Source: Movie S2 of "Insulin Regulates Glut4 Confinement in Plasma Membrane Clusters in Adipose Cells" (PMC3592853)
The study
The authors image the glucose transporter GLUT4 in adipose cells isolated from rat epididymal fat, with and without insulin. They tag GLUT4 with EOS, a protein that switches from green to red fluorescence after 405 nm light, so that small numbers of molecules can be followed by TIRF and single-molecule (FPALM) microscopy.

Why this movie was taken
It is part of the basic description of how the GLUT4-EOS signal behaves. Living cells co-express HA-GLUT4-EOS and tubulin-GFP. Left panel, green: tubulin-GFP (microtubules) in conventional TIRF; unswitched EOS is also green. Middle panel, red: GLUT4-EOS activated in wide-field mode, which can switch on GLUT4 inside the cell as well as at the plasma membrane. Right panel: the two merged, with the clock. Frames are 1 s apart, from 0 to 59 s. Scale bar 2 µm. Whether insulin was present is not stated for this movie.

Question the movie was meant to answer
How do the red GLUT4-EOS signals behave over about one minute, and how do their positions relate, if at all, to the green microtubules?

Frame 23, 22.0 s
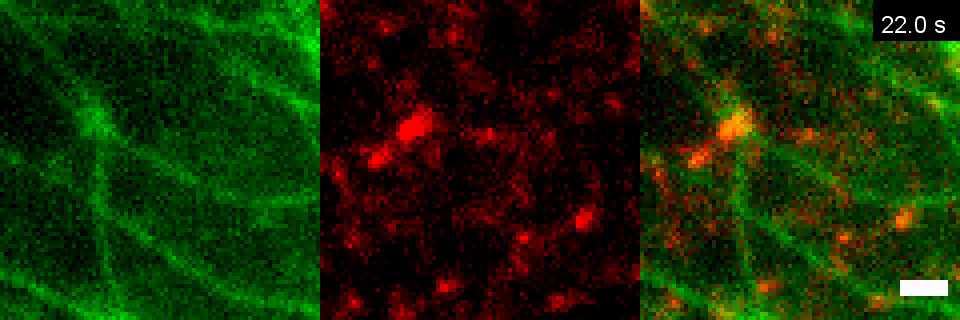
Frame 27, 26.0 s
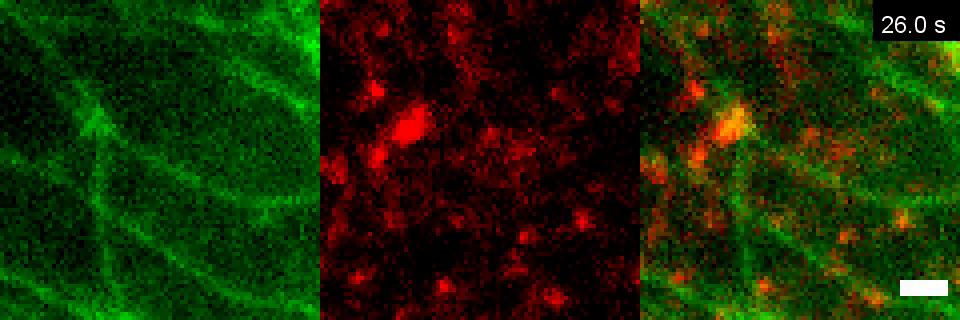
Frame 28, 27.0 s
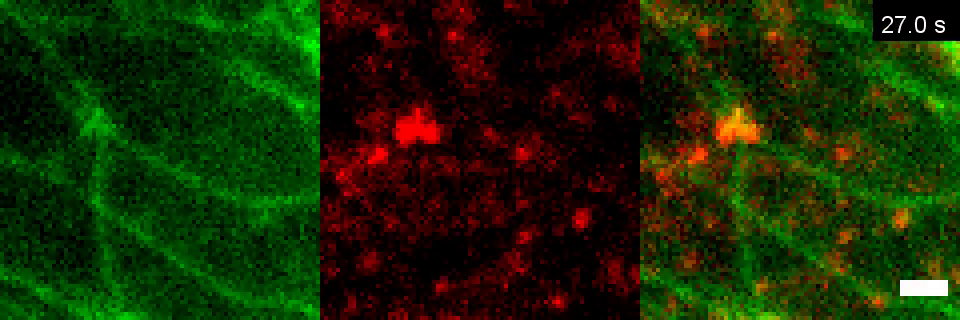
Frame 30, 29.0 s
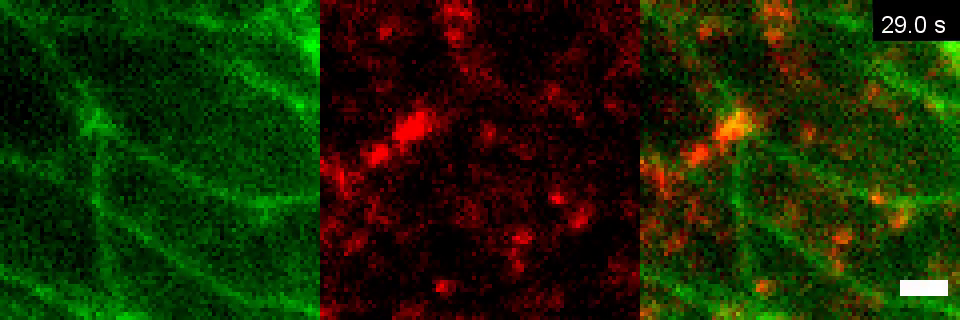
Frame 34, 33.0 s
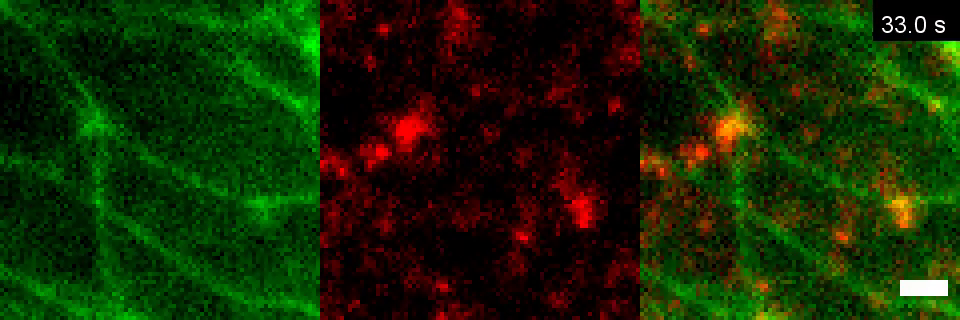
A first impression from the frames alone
A GLUT4 carrier appears to run straight through a microtubule junction past the store, pause, then stop at a crossing. Seen: a bright punctum takes four nearly collinear positions at 26, 27, 28 and 29 s. Steps are about 3 µm, so the mean speed is near 3 µm/s. It pauses at 29-31 s and a body is at the crossing by 33 s. Known: this is fast for a single conventional kinesin, though fast bursts occur in cells. Inference: one carrier passes a large GLUT4 compartment without being retained, stays on the through-going fibre rather than turning onto the thin branch, and is held at the next crossing. The junction may select between cargo that stays and cargo that passes. The linkage is inferred from one-second sampling and is a single event.

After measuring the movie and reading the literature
Glucose-transporter carrier races along microtubule, parks at crossing
In one living rat fat cell, once in a one-minute movie, a bright body carrying the glucose transporter GLUT4 appears to travel about 3 micrometres per second along a microtubule past the edge of a large GLUT4 store, pause just short of the next crossing for about two seconds, and then dock at that crossing until the movie ends.

What cannot be tested comes first. This is one event in one cell, sampled once a second, with no other microtubule movie in the paper. Motor type, the reason for stopping and any sorting by the junction are untested.

The event itself is real. A bright red GLUT4 body lies at the right edge of the main store at 27 s, further along the fibre at 28 s, and 1.1 µm short of the next crossing at 29 s. It barely moves through 31 s, then creeps to the crossing at 32-33 s. Positions from 27 s are within 0.13 µm of the traced fibre. With the 26 s spot, steps are 2.9, 3.4 and 2.6 µm, about 3 µm/s. At a strict threshold the only straight three-frame runs are this event's; 2% of shuffled movies have any. At looser thresholds chance runs appear too. Strong peaks on this stretch of fibre occur in 4 of 60 frames, all in the event. Afterwards 27 of 27 frames at the crossing exceed the earlier maximum.

Two corrections. First, the 26 s spot is 0.93 µm off the bright fibre, on a fainter parallel strand. It is the only very bright spot in the predicted zone in 60 frames, so I keep the link at 0.7, but the carrier may instead have left the store at 27 s. Store signal declines later; a steady decline fits better than a step. "Passes without being retained" rests on this link.

Second, each green frame averages itself and the next nine. The green brightening at the crossing from 25 s, which looks like a node forming before cargo arrives, is what a single step at 33 s would give. Green supports the run at the 27 s and 29-31 s sites but not at 26 or 28 s, and other red transients do not show it reliably. So green is modest support, and whether it is EOS, bleed-through or tubulin is open. Region intensity is conserved only roughly.

The main pause is short of the crossing and the final stop is beside an existing punctum, so an ordinary pause or tether is as good as capture by the crossing.

The paper shows this movie as directed motion along a microtubule; Fig. 2a plots a track that looks like another event. GLUT4 at microtubule intersections, with traffic to and from them, is reported in muscle. What is left is a single detailed example in a fat cell: known transport, well seen, with junction selection untested.

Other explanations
1. Carrier left the store at 27 s; 26 s spot unrelated (0.25). For: 26 s spot 0.93 µm off the main fibre; 27 s body touches the store edge; 26 s has no green signature; store signal falls afterwards (16.8-17.2k before, 15.1k, then 13.7k; controls 20.5/22.2k, 20.7k, 19.5k). Against: the only frame in 60 with such a bright spot in the predicted zone is 26 s; a straight-line store decline fits better than a step (residual 53.0 vs 62.2).
2. Separate puncta blinking at fixed sites (0.06). For: 1 s sampling; no green signature at 28 s. Against: in order, on fibre, only in these frames, lasting gain at the end.
3. A green node assembles at the crossing from 25 s and captures the cargo (0.05). The apparent early rise is explained by forward averaging with a step at 33 s; tubulin change at 33 s itself is not excluded.
4. Junction selects between cargo that stays and passes (0.1): untested, one passage, no counts.
5. Ordinary motor pause or tether unrelated to the crossing (0.4): main pause is 1.1 µm short of it; final stop is at it, next to an existing punctum.

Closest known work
PMC3592853 (source, opened): same movie and same basic claim, transport along a microtubule; leaves out route, speed, store passage and stop.
PMC10171867 (nearest other paper, opened in passages): muscle; GLUT4 enriched at microtubule filament intersections, with budding, fusion and bidirectional movement to and from them. Differs: muscle; no single pass-then-stop event in the passages read.
PMC3423385 (opened in passages): 3T3-L1 adipocytes; long-distance GLUT4 vesicle movement along microtubules in TIRF, rarely before fusion; cites halting on microtubules after insulin in rat adipocytes. No crossing outcomes in the passages read.
PMC5424486 (opened): only its reference list helped, citing Lizunov 2005 on halting and tethering of mobile GLUT4 vesicles in rat adipose cells; not read.
PMC12937800 (opened in passages): vesicle pause and run; cites Bálint 2013 and Ross 2008 on microtubule intersections; neither was read.
Left as new: one example in a rat adipose cell of a carrier skirting a GLUT4 store at a junction and docking at the next crossing.

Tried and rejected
Green node assembling before the cargo: seen as 94 at 24 s to 141 at 33 s, but produced by the forward 10-frame average. Store losing signal in a step at passage: a straight line fits better. Green as a general detector of single-frame red spots: positive control failed. Motion streak: the 28 s spot is compact (sigma 0.32/0.30 µm vs 0.18-0.27 static), so exposure is well under 1 s or motion is intermittent; exposure for this movie not found in the passages read. More runs on this fibre: none in 60 s. Matching Fig. 2a to this event: does not fit.

